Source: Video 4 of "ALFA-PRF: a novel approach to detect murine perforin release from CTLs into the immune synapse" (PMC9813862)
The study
The authors fused a short ALFA tag to the amino-terminus of mouse perforin, the pore-forming protein of cytotoxic lymphocytes, and test whether fluorescent anti-ALFA nanobodies can be used to follow it in live cells.

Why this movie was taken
It is the untreated condition in a set comparing treatments and genotypes. Primary CD8 T cells from Prf1-/-.OT1 mice (no perforin of their own) carry Lifeact-mScarlet (red, actin) and ALFA-tagged wild-type perforin. They settle on glass coated with anti-CD3/CD28 antibodies, which stimulates them to form synapses. FluoTag-X2 anti-ALFA Atto 488 nanobody (green) is in the medium. Live TIRF imaging shows only a thin layer next to the glass. Single panel, two-colour overlay; one frame every 5 min for 45 min, clock in min:s, starting about 3 min after cells were added. Scale bar 10 µm.

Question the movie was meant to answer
What happens to the actin and nanobody signals at the contact surface over time, and where is each found?

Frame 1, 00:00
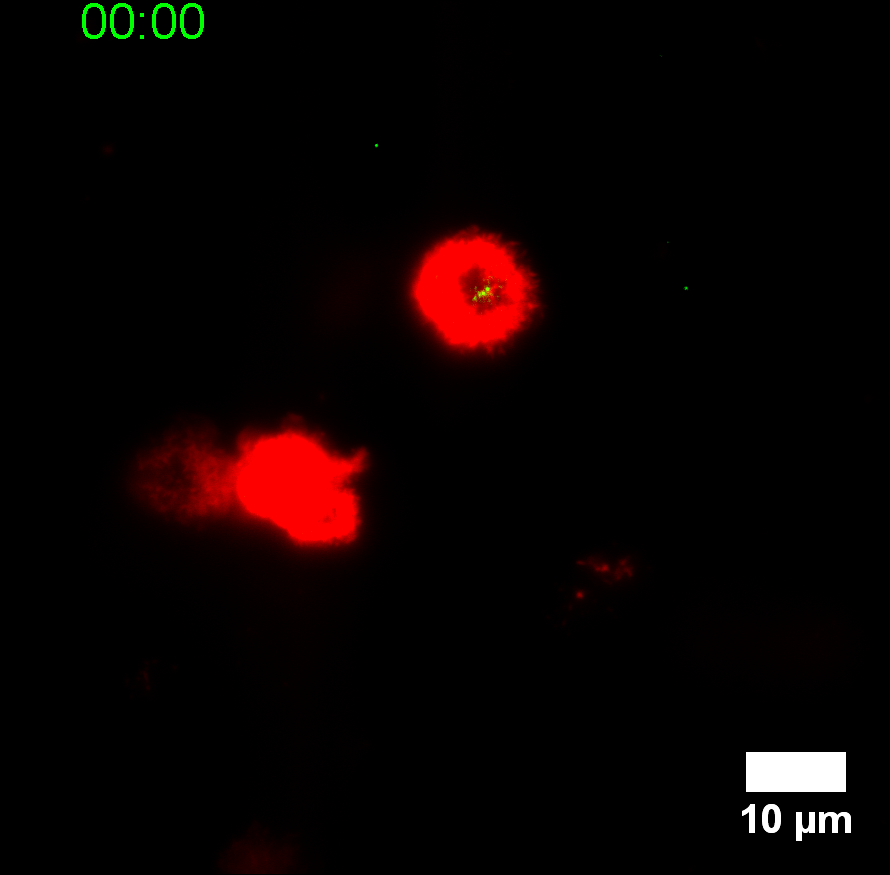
Cytotoxic T cells kill by exocytosing perforin and granzymes from lytic granules into a synapse. T-cell receptor engagement normally drives spreading on branched actin, followed by actin clearance from the centre, while the centrosome brings granules to that cleared membrane. Here anti-CD3/CD28 glass replaces the target cell, so there is no target membrane for perforin to attack. The nanobody waits outside and should not cross intact membrane, so it should label ALFA-perforin only once granules open to the medium. The experiment asks when and where that happens relative to actin.

About 3 min after addition, the upper cell already has a mature-looking synapse. It has spread to about 12 µm, with a dense Lifeact ring, a fringe of fine protrusions and an actin-poor centre. Nanobody puncta cluster within that centre, so this cell has probably begun degranulating before filming started; nonspecific trapping beneath the cell is not excluded by this frame alone. The clustered cells below keep actin across most of their contact, with only a small gap in one, and show no evident nanobody, though saturated Lifeact could mask weak signal. Their dim neighbour may express less Lifeact or be less closely attached. Isolated nanobody specks on bare glass are probably aggregates or stuck debris.

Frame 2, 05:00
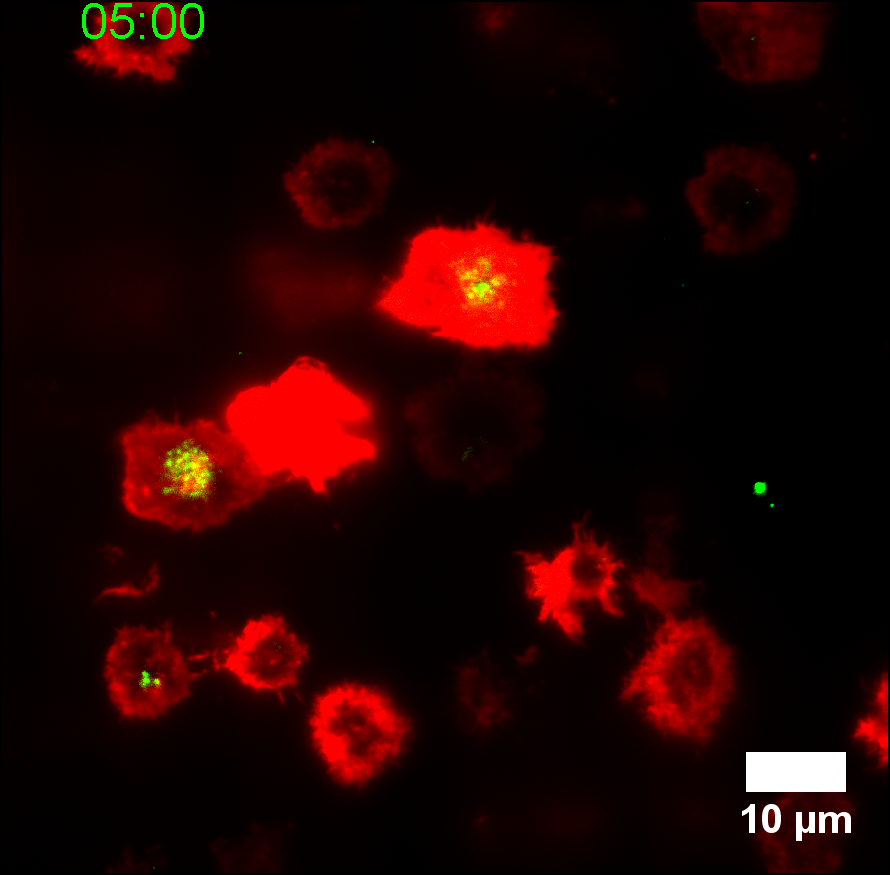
The T cells are building synapses quickly, and several now expose perforin to the medium. Many new cells have landed and spread, most with Lifeact rings around actin-poor centres, so ring formation takes less than 5 min. The formerly dim neighbour has flattened to about 14 µm and gained dozens of nanobody puncta in a central patch about 5 µm across. Its earlier dimness therefore partly reflected loose attachment. A newly arrived cell at lower left has a compact central cluster.

Because other rings of similar shape show little or no nanobody, simple trapping beneath a cell becomes less likely. Clearing actin evidently does not suffice for detectable release; granule content, granule docking or perforin expression probably differs between cells.

The upper cell has spread to about 18 µm at its widest, and its nanobody signal has risen about tenfold across a field about 5 µm wide, as expected if it kept secreting. Its actin-poor centre has narrowed from about 4 to 2 µm but not closed, with puncta around it and over the bright Lifeact beside it. In CTLs on antigen-coated glass, actin recovers across the synapse only after secretion (PMC4448150); narrowing alongside such a gain does not fit a finished release, although saturation hides finer gaps.

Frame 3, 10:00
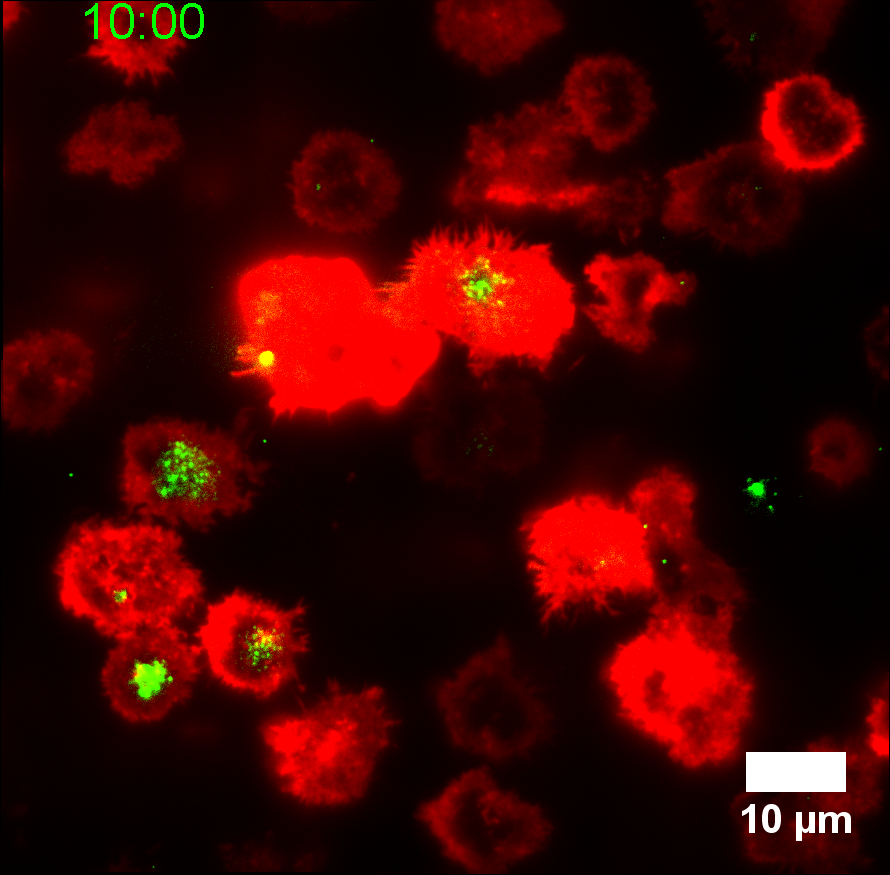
The T cells keep degranulating, and one of them shows the order of events. The small lower-left cell that had an actin ring with barely detectable nanobody at 05:00 now carries about twenty puncta in its centre, so perforin became exposed after the ring had formed. Its neighbour's compact cluster has grown from about 2 to 3.5 µm and brightened several-fold, probably as more granules fused at the same site. A newly landed cell between the secreting cells already has one small cluster. On apparently bare glass at right, a compact nanobody spot has gained satellite puncta and nearly doubled its signal, so it may be more than stuck debris.

The two earlier secretors keep their central patches, so exposed perforin stays at the contact rather than dispersing within minutes. It may be held by granule material or membrane, or replenished by new fusion. In the upper cell, the actin-poor gap among the puncta has widened again to about 3 µm, so its narrowing at 05:00 was not a lasting recovery.

Several rings still have almost no nanobody, and one nearby cell has filled its ring without detectable release. The round, very bright spot at the edge of the saturated cell mass is more likely an aggregate than secretion.

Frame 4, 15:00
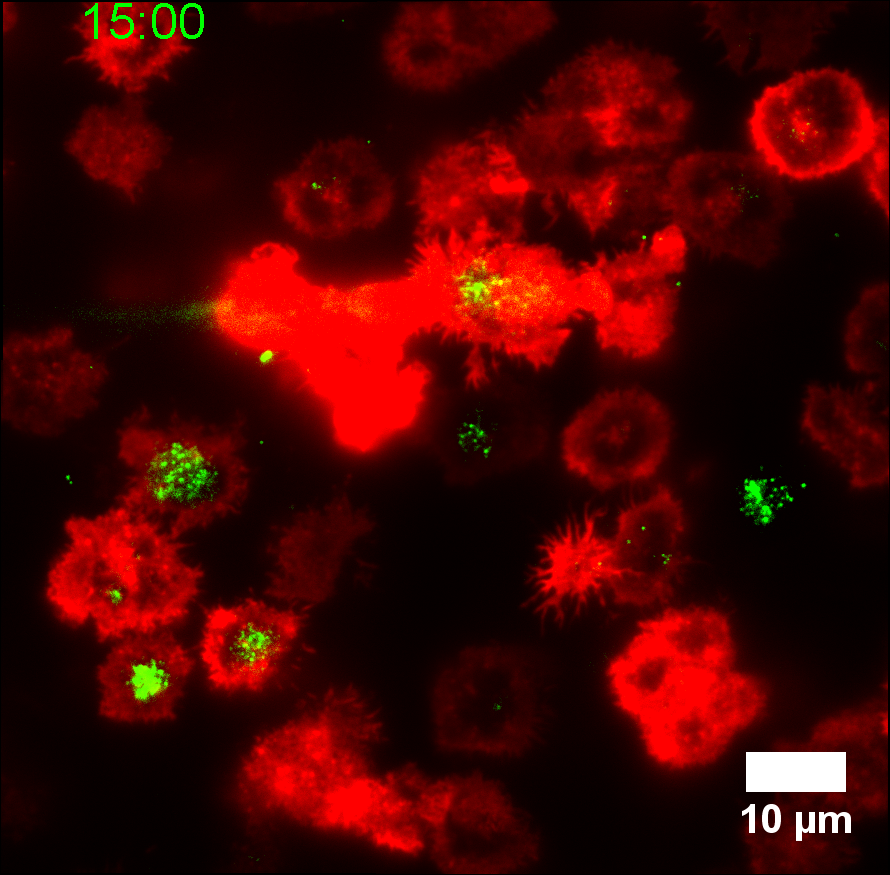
More T cells have begun exposing perforin, while some early secretors have slowed. The very dim Lifeact cell below the upper secretor had a few faint puncta at 10:00 and now carries more than a dozen brighter ones across about 3 µm, as expected if granules fuse one after another at a central site. The bright ring at upper right has also gained a few central puncta. Two lower-left patches are almost unchanged, so those cells may have spent their ready granules, with exposed perforin still held in place; the third has gained about 30%.

The upper secretor is not finished. Its original patch is steady, but a second field of puncta has appeared beside it under dense Lifeact, stretching the labelled zone from about 6 to 9 µm. Either granules are fusing at a new site or exposed perforin has spread along the contact.

On apparently bare glass at right, the patch that was already gaining satellites at 10:00 has nearly tripled its signal, to about 20 puncta across 4.5 µm. This is probably a secreting cell with undetectable Lifeact. The spot beside the saturated mass stayed put as those cells shifted, fitting material stuck to the glass.

One strongly labelled cell has shrunk to a spiky star, probably retracting along adhesion fibres. A newly landed ring beside it shows almost no nanobody, so ring formation still does not predict release.

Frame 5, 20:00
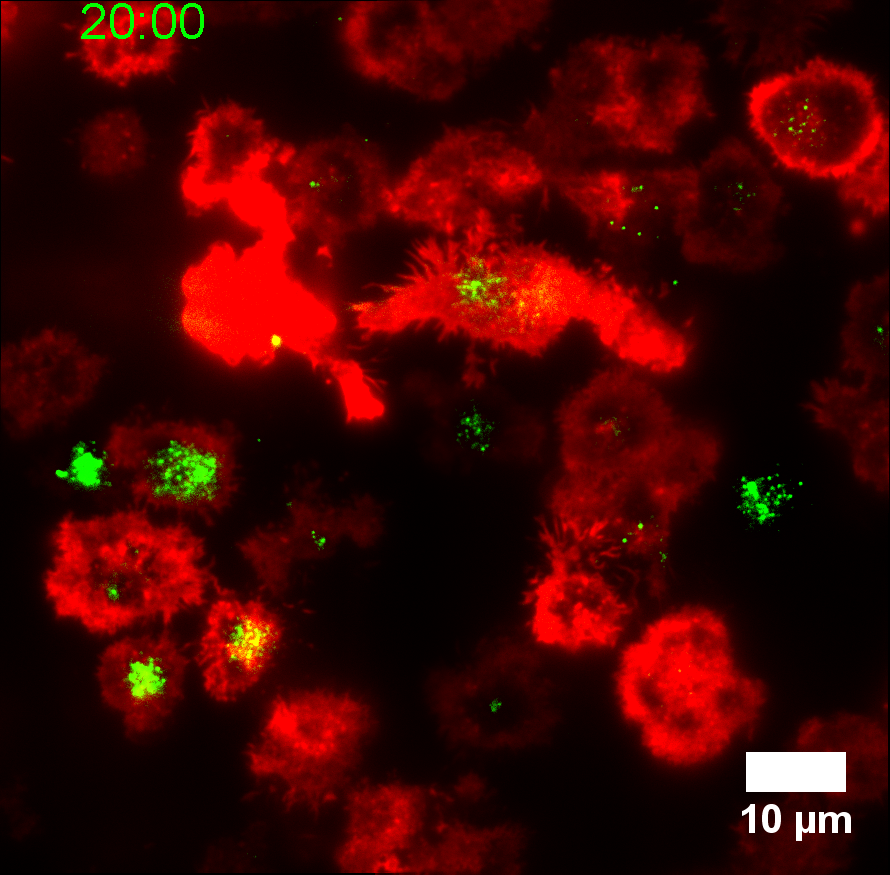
The T cells are still exposing perforin, and one release is fast. Beside the upper of the lower-left secretors, a few specks have become a dense nanobody cluster about 4 µm wide within 5 min. Like the patch on the right, it has no clear Lifeact, so it probably marks another cell with little or no reporter. Elsewhere release is sparser: the thick upper-right ring has more central puncta, and a dim cell among the lower-left group has its first distinct few.

The older patches no longer behave alike. Two lower-left patches have brightened by about 30 and 50%, the most compact one is steady, and the upper secretor's original patch has dimmed by almost a third. In the lower-left cell with the largest gain, Lifeact over the nanobody has doubled at the same time. Closer adhesion would raise both signals together; further release with actin returning is also possible, so this is not clear evidence that actin recovery has ended secretion.

The saturated cells have pulled away from the upper secretor, and one extends upward into a ring almost without nanobody. Their bright spot has shifted nearly 2 µm, so it is probably attached to a cell, not fixed to the glass. A ring-shaped contact now lies alongside the spiky cell's remaining fibres; it is probably the same cell re-spreading, in which case its retraction was not detachment.

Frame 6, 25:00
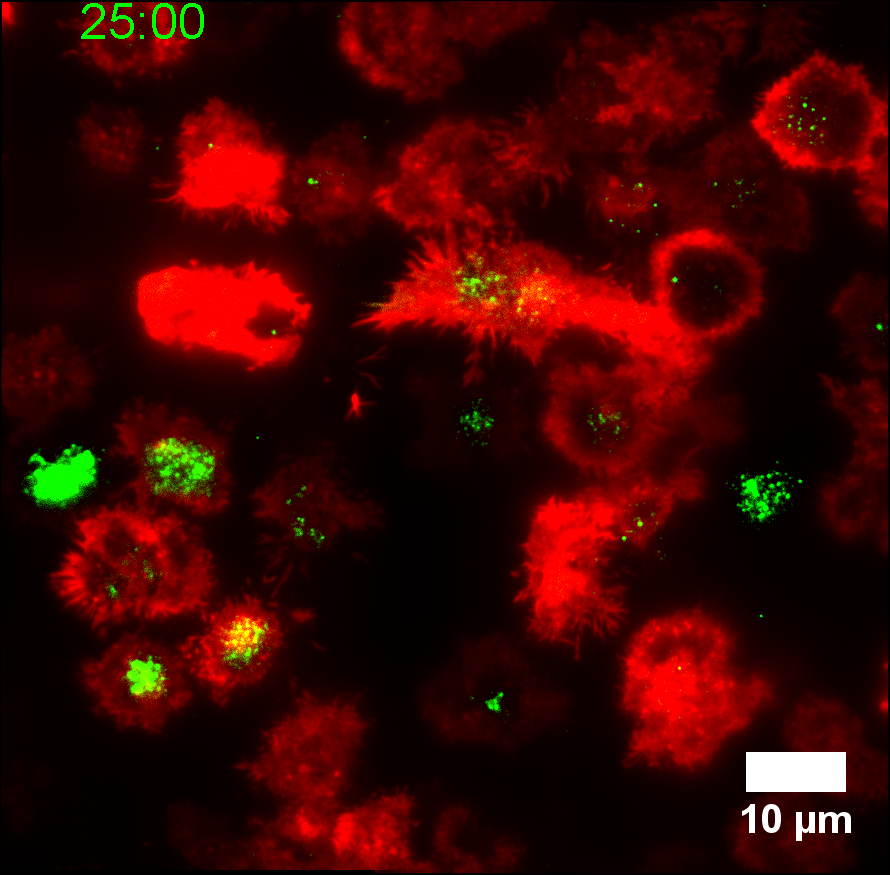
The T cells are still exposing perforin, mostly a few puncta at a time. The dim cell right of the lower-left group now has several small clusters across about 5 µm, and the ring below the upper secretor has gained central puncta. The older patches persist.

The Lifeact-negative cluster at far left behaves differently: it has widened from about 5 to 7 µm into a nearly continuous, saturated mass. Massive secretion is possible, but a dying cell with a leaky membrane could also admit nanobody to its stored perforin, so my secretion reading is now less secure.

The saturated cells have separated, leaving an actin-rich scrap and fibres on the glass. The lower one has opened an actin-poor gap holding one nanobody punctum, much dimmer than the earlier bright spot nearby, so its source remains unclear.

A T cell has newly formed a sharp ring beside the upper secretor. Its brightest speck was already on the glass, so it is not evidence of secretion.

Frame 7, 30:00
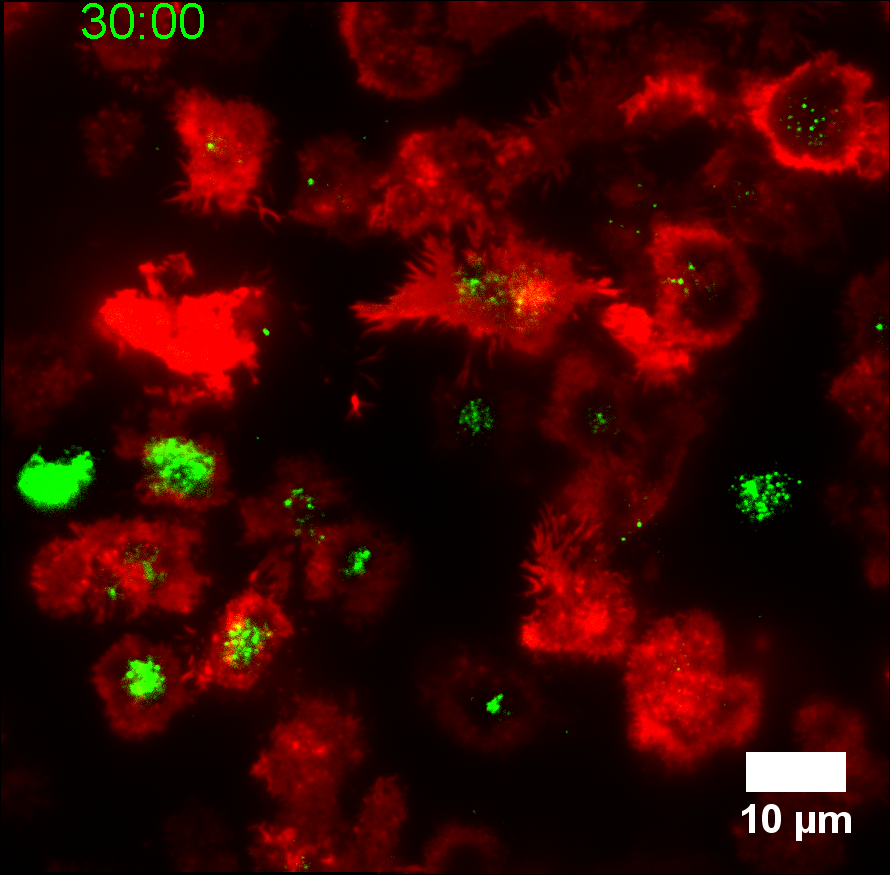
The T cells are still starting new releases, and two of them bear on timing. The ring beside the upper secretor, nearly empty at 25:00, now holds roughly ten central puncta, so perforin exposure again follows ring formation. Right of the lower-left group, a cell with a faint Lifeact ring has appeared with a central cluster about 3 µm long, so it probably attached and degranulated within 5 min. The upper-left cell also shows more faint puncta, though its reduced Lifeact saturation could have unmasked them. The large lower-left cell that kept only one small cluster for 15 min has doubled its label, so secretion can resume late.

In the lower-left secretor with central actin overlap, Lifeact over the patch has fallen by more than half while its nanobody is nearly unchanged, so that overlap was temporary and its loss brought no new release.

The saturated cell has withdrawn leftward, and its punctum now lies just outside the main Lifeact edge, either on the glass or on a thin process. Near the upper-right ring, puncta persist where a Lifeact patch has faded. Some label may therefore be shed perforin bound to the coated surface, although nonspecific debris remains possible.

The far-left mass is nearly the same size, and its saturation hides whether it is made of separate puncta, so leaky cell and massive secretion stay equally open.

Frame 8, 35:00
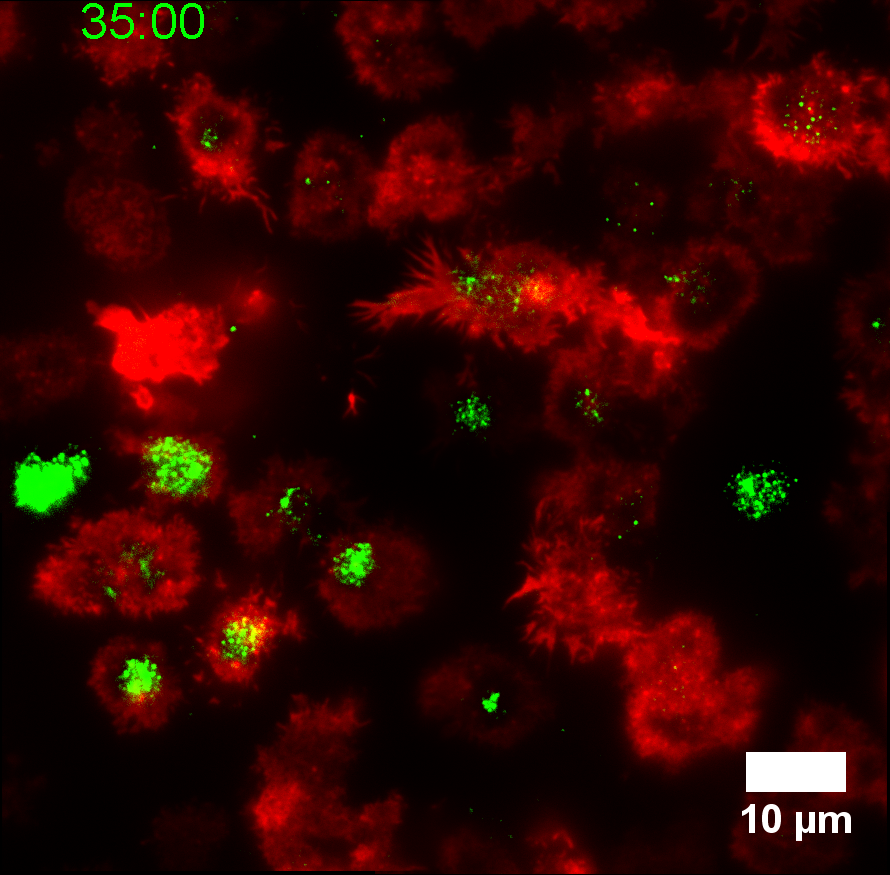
The T cells are still exposing perforin, but fast gains are now confined to a few contacts. Just right of the lower-left secretors, one dim cell has spread to about 11 µm while its nanobody cluster grew from about 3 to 4 µm and roughly tripled in signal, as expected from repeated fusion at one site. Lifeact beneath that cluster rose as well, so this release did not require further clearing, at least at this resolution. The similarly faint ring farther down has not enlarged its cluster, so secretion can stall early. The very dim cell below the upper secretor has gained about half again.

The upper-left cell has cleared Lifeact from its centre, where more puncta now show. Some were visible before clearing, so complete clearance was probably not required for its first exposure, although saturation could have hidden a small gap. Conversely, actin has crept back among the persistent puncta in the upper-right ring, possibly recovery after release.

The saturated cell's bright punctum moved about 3 µm with its edge, so it is probably attached to the cell. The far-left mass shows distinct puncta along its margin, which granule fusion would explain more easily than a leaky cell, without excluding either.

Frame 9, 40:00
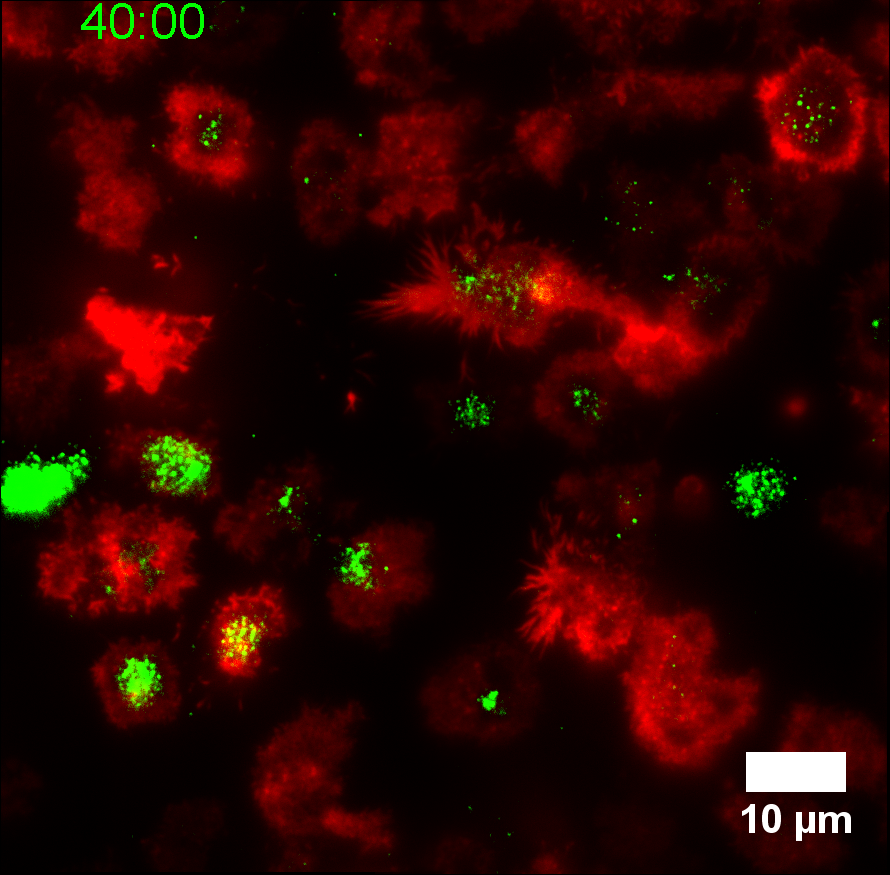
The T cells have largely stopped adding new release sites, while their actin keeps remodelling. Most established patches hold steady, including the one lacking detectable Lifeact at right, so exposed perforin outlasts the burst that delivered it. The recent fast gainer's cluster has loosened and dimmed by about a quarter, and the stalled ring farther down is still stalled.

The upper-left cell is an exception: it has pulled in its fibres and rounded into a thick actin ring, and its central puncta have brightened by about 60%, through late fusion or closer contact. The upper-right ring has cleared its centre again, so my suggestion of recovery there was premature. Conversely, Lifeact now overlaps more of the nanobody in two lower-left cells, whose label has fallen slightly. Central actin density evidently fluctuates without a matching change in release.

The saturated cell has shrunk to a ragged triangle and its bright punctum is gone, probably detached or lifted out of the TIRF layer. The far-left mass has widened to at least 9 µm, beyond the field edge; continued secretion and a leaky, dying cell both remain possible.

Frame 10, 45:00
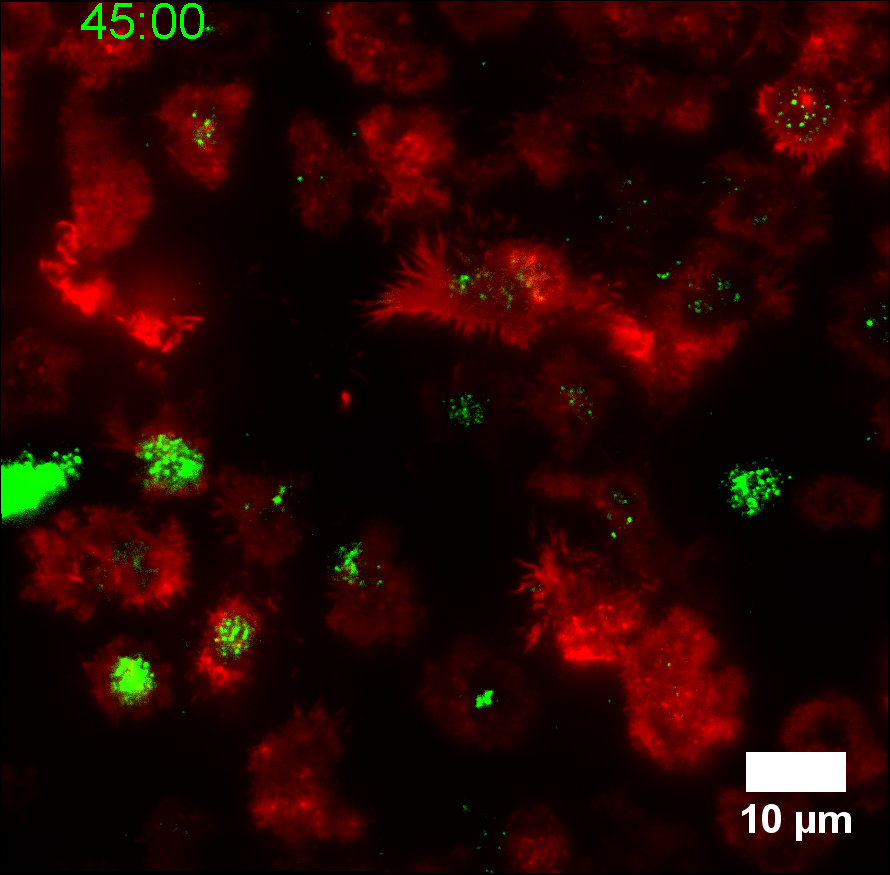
The T cells are now losing detectable perforin from many contacts, with only slight new release. Nanobody outside the far-left mass falls by nearly a fifth in 5 min. The upper secretor, the recent fast gainer, the very dim cell below the upper secretor and the ring beside it each lose about half, while the Lifeact-negative patch at right, the upper-right ring and the lowest-left secretor stay within about 10%. Bleaching or focus drift should dim all of them, so uptake, dispersal or lifting from the TIRF layer is more likely. Small gains continue in the dim cell above the spiky one and in the ring right of the upper secretor, whose puncta now reach farther into its centre.

Both lower-left cells with central overlap have lost more than half the Lifeact over their patches, and their nanobody has dropped too, by a quarter in one and a half in the other. Joint dimming suggests that these contacts are loosening, so it does not show actin clearing acting on release. The upper-right ring has contracted from about 11 to 9.5 µm and gained a compact Lifeact spot among unchanged puncta.

The saturated cell has split into two ragged pieces, one trailing curled fibres, as if torn during detachment. The far-left mass runs past the field edge, so its further growth cannot be judged.

Overall, nanobody collects mainly within actin-poor centres and most patches remain at 45:00, but clearing alone does not predict release, and persistent signal does not prove continuing secretion.

